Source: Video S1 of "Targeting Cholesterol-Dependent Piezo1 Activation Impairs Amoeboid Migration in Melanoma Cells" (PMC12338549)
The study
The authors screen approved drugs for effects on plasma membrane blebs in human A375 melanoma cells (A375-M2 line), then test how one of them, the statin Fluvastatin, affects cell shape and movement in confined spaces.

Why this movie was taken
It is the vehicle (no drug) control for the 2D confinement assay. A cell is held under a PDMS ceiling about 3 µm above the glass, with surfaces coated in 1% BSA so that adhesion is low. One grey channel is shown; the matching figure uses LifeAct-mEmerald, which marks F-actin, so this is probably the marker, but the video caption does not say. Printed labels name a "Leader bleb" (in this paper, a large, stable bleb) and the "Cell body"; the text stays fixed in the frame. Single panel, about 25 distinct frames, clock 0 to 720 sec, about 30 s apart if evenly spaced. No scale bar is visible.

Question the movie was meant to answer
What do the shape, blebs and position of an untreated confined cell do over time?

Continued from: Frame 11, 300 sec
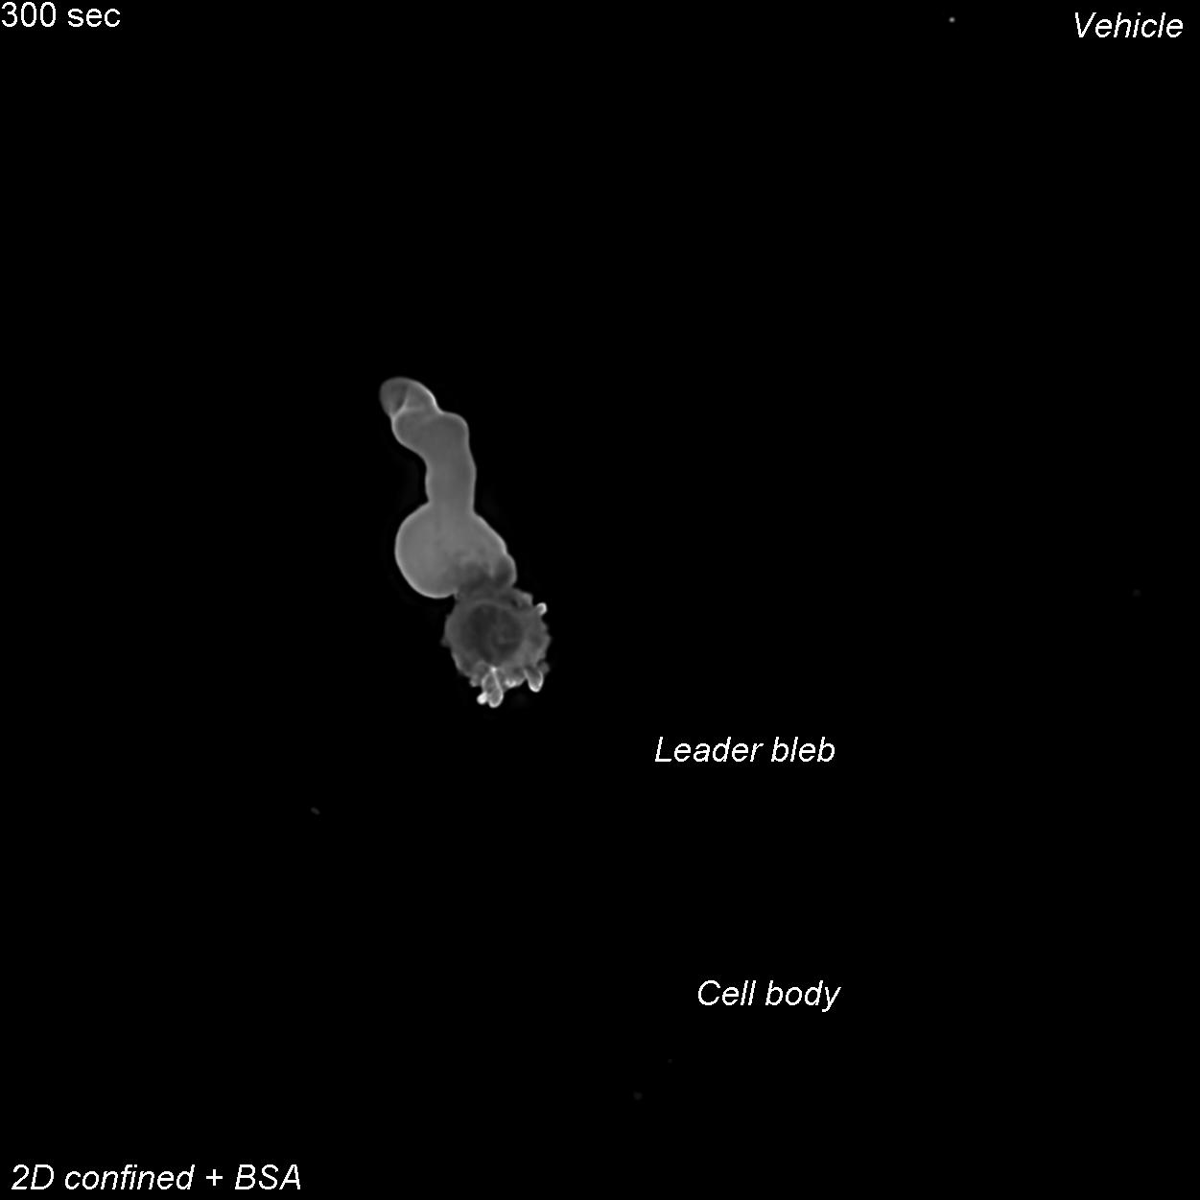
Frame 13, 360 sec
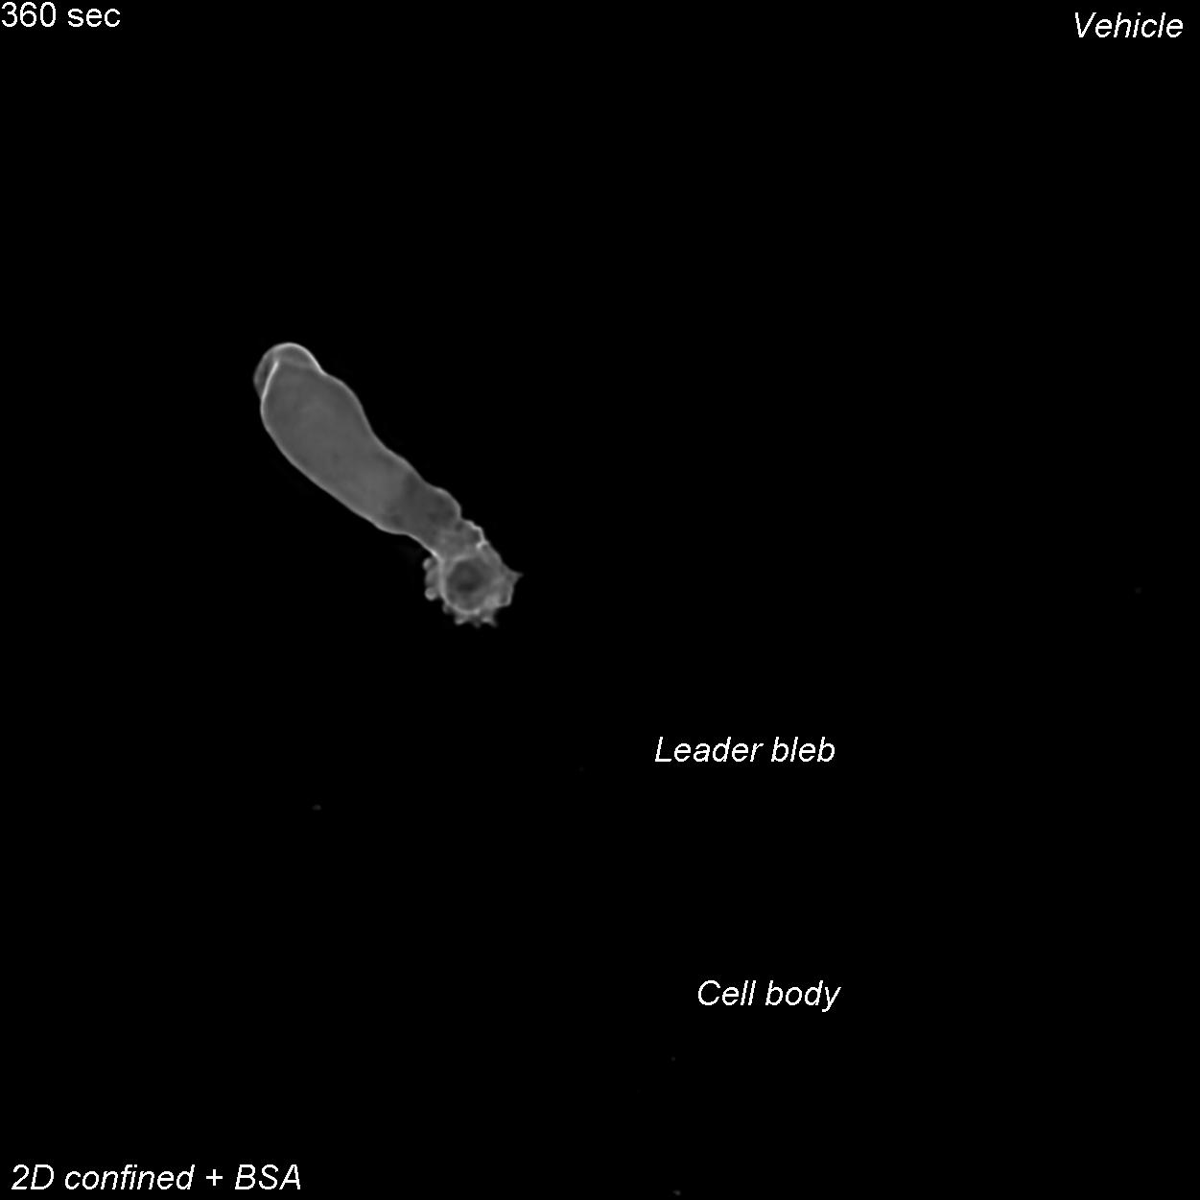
The cell gathers its kinked leader bleb into one broad lobe and then drives it forward again, while more of the body's contents move into it. By 330 sec the swollen base and narrow distal arm have merged into a smooth, shorter pear, probably because the arm's cortex contracted and pushed cytosol back into the wider base. By 360 sec the bleb is longer and slimmer, turned about 15°, with a new tip bulge beyond a bright curved line. The bulge's rim is strong on only one side, so cortex has probably reformed there first.

The dim material persists and by 360 sec fills the bleb's base, ahead of a narrower, crinkled, bright-edged neck. This makes overlap a less likely explanation for its earlier entry.

The body loses about another quarter of its area. The round dim region inside it also narrows by 330 sec and is small and less distinct by 360 sec, as the dim area in the bleb grows. Contents are therefore probably passing forward; they could be organelle-rich cytoplasm, nucleus squeezing through the neck, or both. The body still advances by about 0.6 of its diameter at 300 sec over these 60 sec, while short blebs continue to form around it.

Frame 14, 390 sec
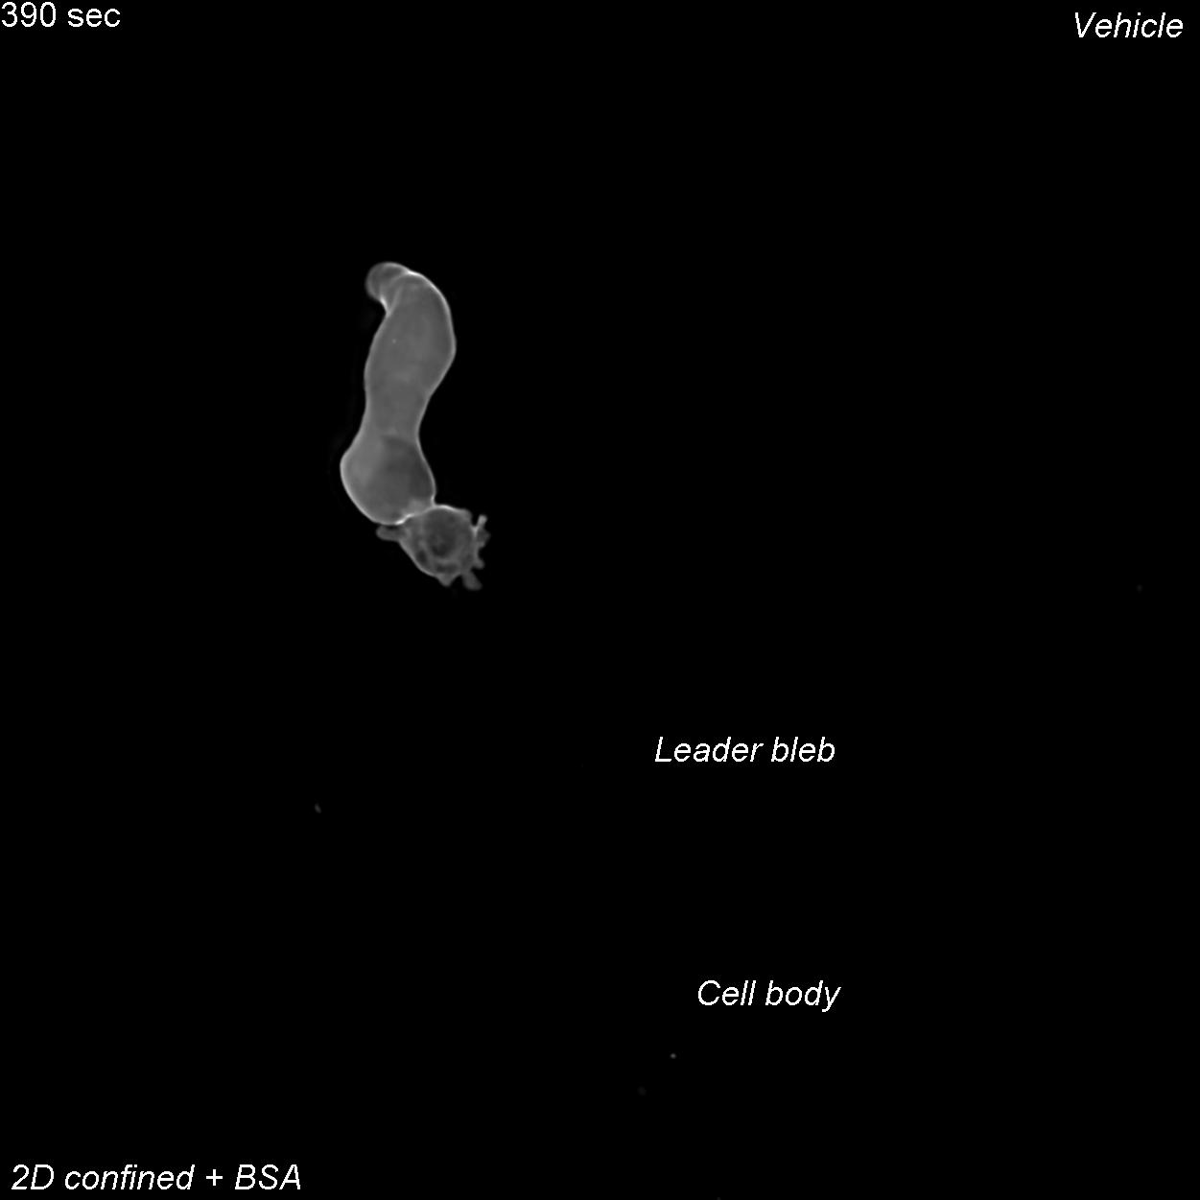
The cell turns again and closes its neck behind the material it has moved forward, so bleb and body are once more distinct. The former broad, crinkled neck is now a tight waist edged by bright signal. If this is LifeAct, F-actin has probably concentrated and contracted there, squeezing cytoplasm into the base, which has swollen into a lobe. The body has lost roughly another 30% of its area, as expected if more of its contents went forward.

The dim material spreads along one side of that lobe, smoother and sharper-edged than before. Organelles remain plausible, but without a nuclear marker part or all of it could be nucleus. The small round region left in the body need not then be a whole nucleus.

The distal bleb swings by roughly 45°, while the body advances by about half its diameter; weak hold would permit such pivoting. The tip hooks sideways into a small, dimmer cap beyond curved lines, suggesting new outgrowth from one side. The body's blebs are now fewer but more finger-like, so cortical instability persists behind the neck.

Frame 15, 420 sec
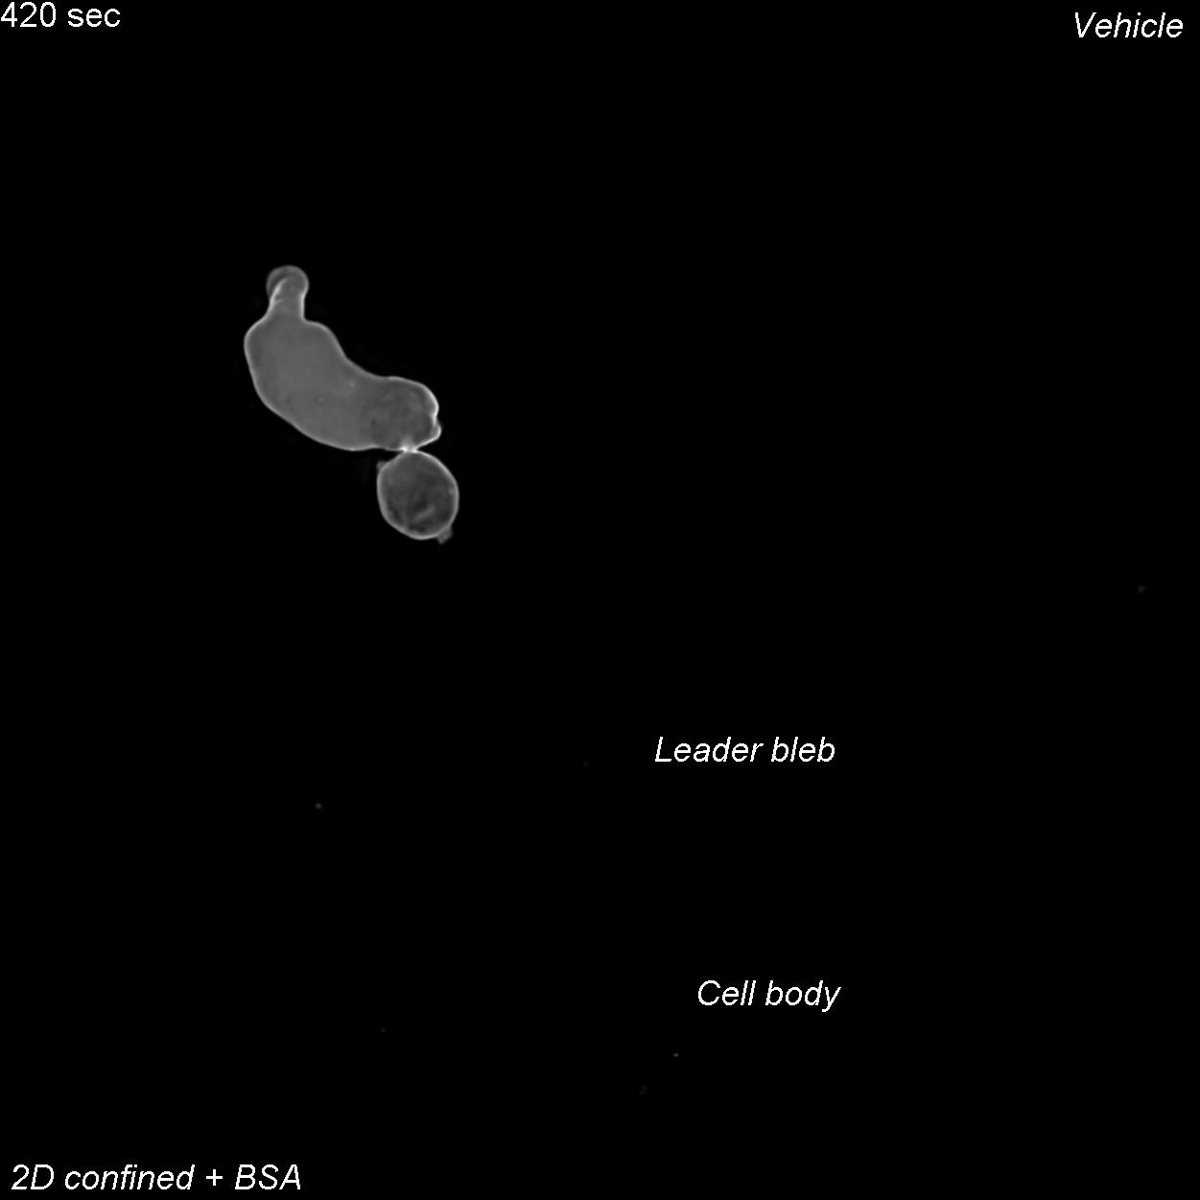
The cell pinches its neck further and probably returns some cytoplasm to the body, while the leader bleb turns again and the body keeps following. The neck is now a tiny bright junction, consistent with stronger local contraction if this is LifeAct. The body has grown by roughly a third in area while the bleb has shortened and lost a similar absolute area, so contents probably moved back before the neck closed this far, though flattening could also enlarge the body. Its finger-like blebs are almost all gone from a smooth, continuous rim; refilling may have taken up their membrane as they retracted.

The dim material left in the bleb's base is fainter and mottled rather than sharp-edged. Organelle-rich cytoplasm would look like this, but so could a nucleus that has changed shape or lies out of focus, so its identity stays open.

The body advances about 0.7 of its diameter as the bleb swings roughly 50°, its base now overhanging the opposite side of the neck. A narrow tip bulge has grown nearly along the old heading, with a dim cap beyond a bright curve: probably another breach of older cortex.

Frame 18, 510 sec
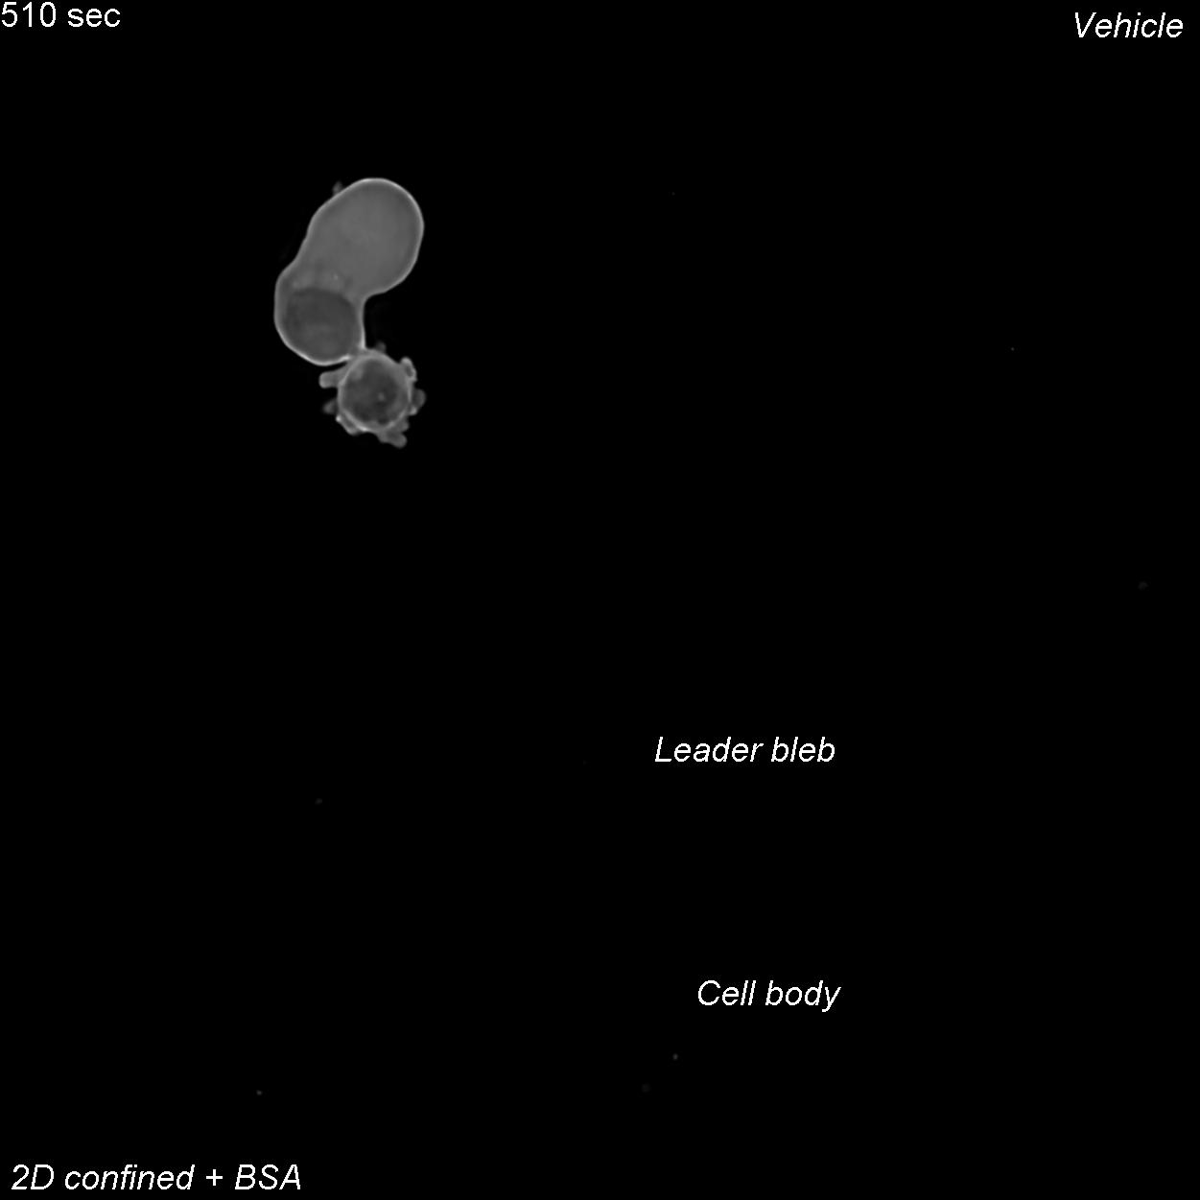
The leader bleb goes through another cycle of contraction and refilling, and the cell keeps migrating on a new heading. At 450 sec the bleb has straightened, and its narrow extension is reduced to a small tip cap. By 480 sec the main bleb has gathered into a rough-edged lobe with a thin, dim-capped arm, probably because cortical contraction squeezed cytosol through a weak tip. By 510 sec a broad, smooth distal lobe replaces the arm, turned about 55°; whether the arm inflated or retracted is unseen. The leader bleb's total area hardly changes, so this is mostly redistribution within it.

The body advances about 1.2 diameters, slowest while the arm forms. Blebs spread from its rear around its whole edge and become finger-like. The area inside its main rim falls by roughly a fifth, but with the blebs included the body does not shrink, so its cytoplasm has probably gone into its own blebs rather than forward through the narrow neck.

The dim material in the bleb's base has a straight front at 450 sec, is barely visible in the gathered lobe at 480 sec, and by 510 sec is smooth, rounded and sharply bounded. That last form suits a nucleus better than loose organelles, so much of the nucleus may lie ahead of the neck; a change in height or focus could explain its fading at 480 sec.

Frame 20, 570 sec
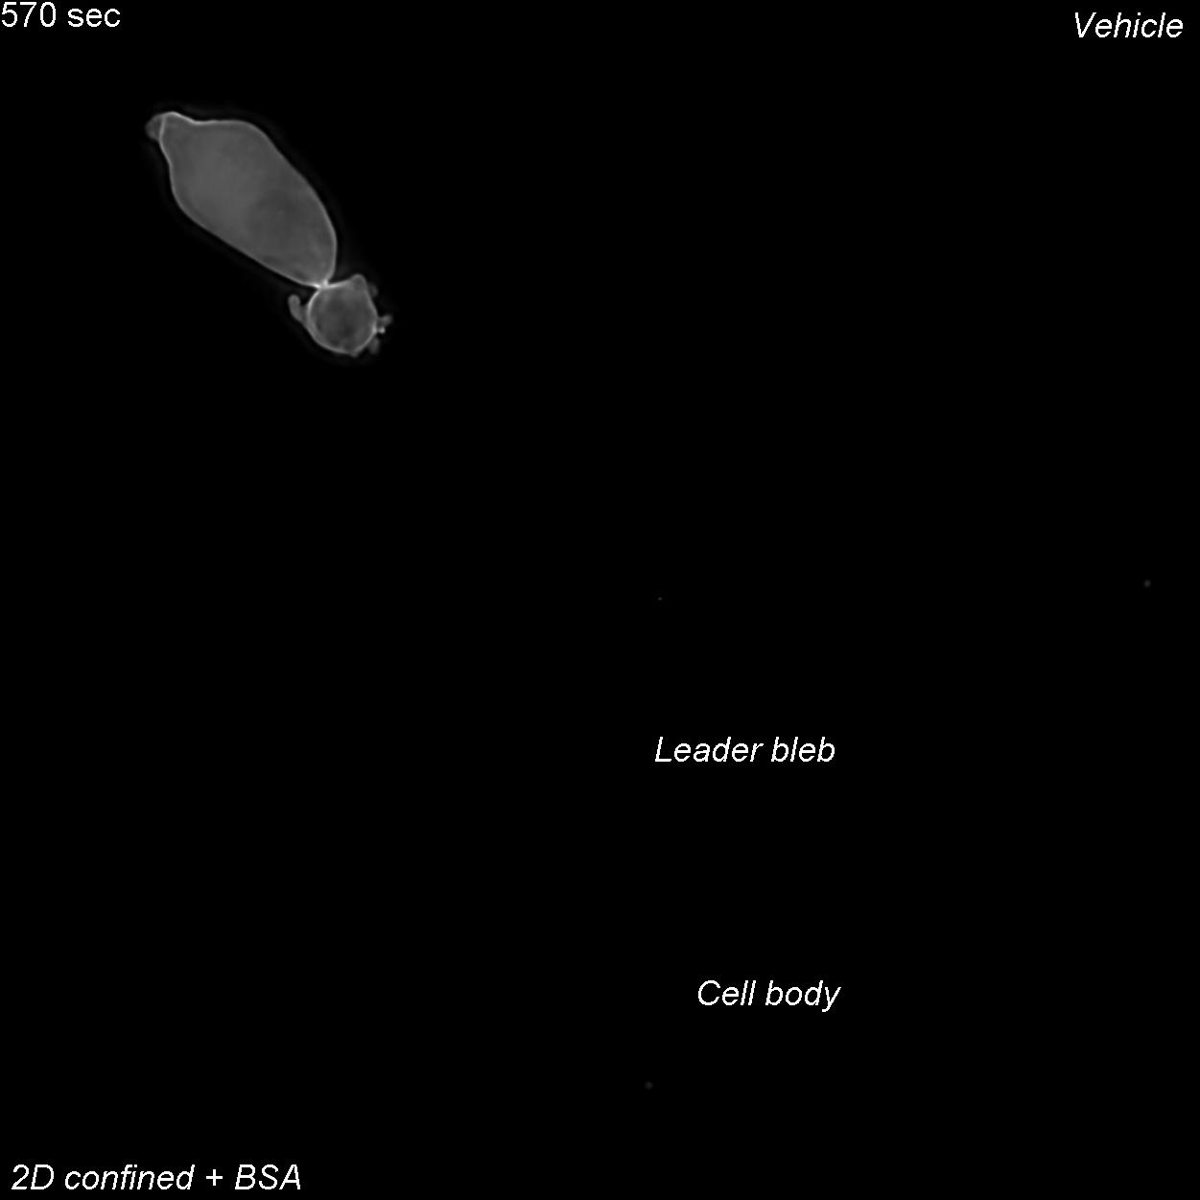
The leader bleb pulls itself straight and the body follows steadily. Its two bent lobes have merged by 540 sec into one tapered spindle of roughly unchanged area, so cytosol was probably mostly redistributed within the bleb. The bleb turns about 35° by 540 sec and nearly 20° more by 570 sec, while the body takes two similar steps totalling about 1.1 diameters. Steady travel through this reshaping fits retrograde cortical flow, still unseen.

A narrow tip bulge appears by 540 sec and is a shorter, sideways cap by 570 sec. A bright curve at its base suggests that older cortex limits its spread. The bright neck stays tightly pinched.

The dim material lies slightly farther from the neck, still with a clear front at 540 sec, and softens to a diffuse patch by 570 sec. A nucleus could reshape or lose focus, but cytoplasmic mixing also fits, so its identity is again open. The body's blebs become fewer, though one long finger persists beside the neck, and the body with its blebs is about a fifth smaller by 570 sec. Because the area inside the main rim falls only slightly, much of that loss is probably bleb retraction; some cytoplasm may also have moved forward.

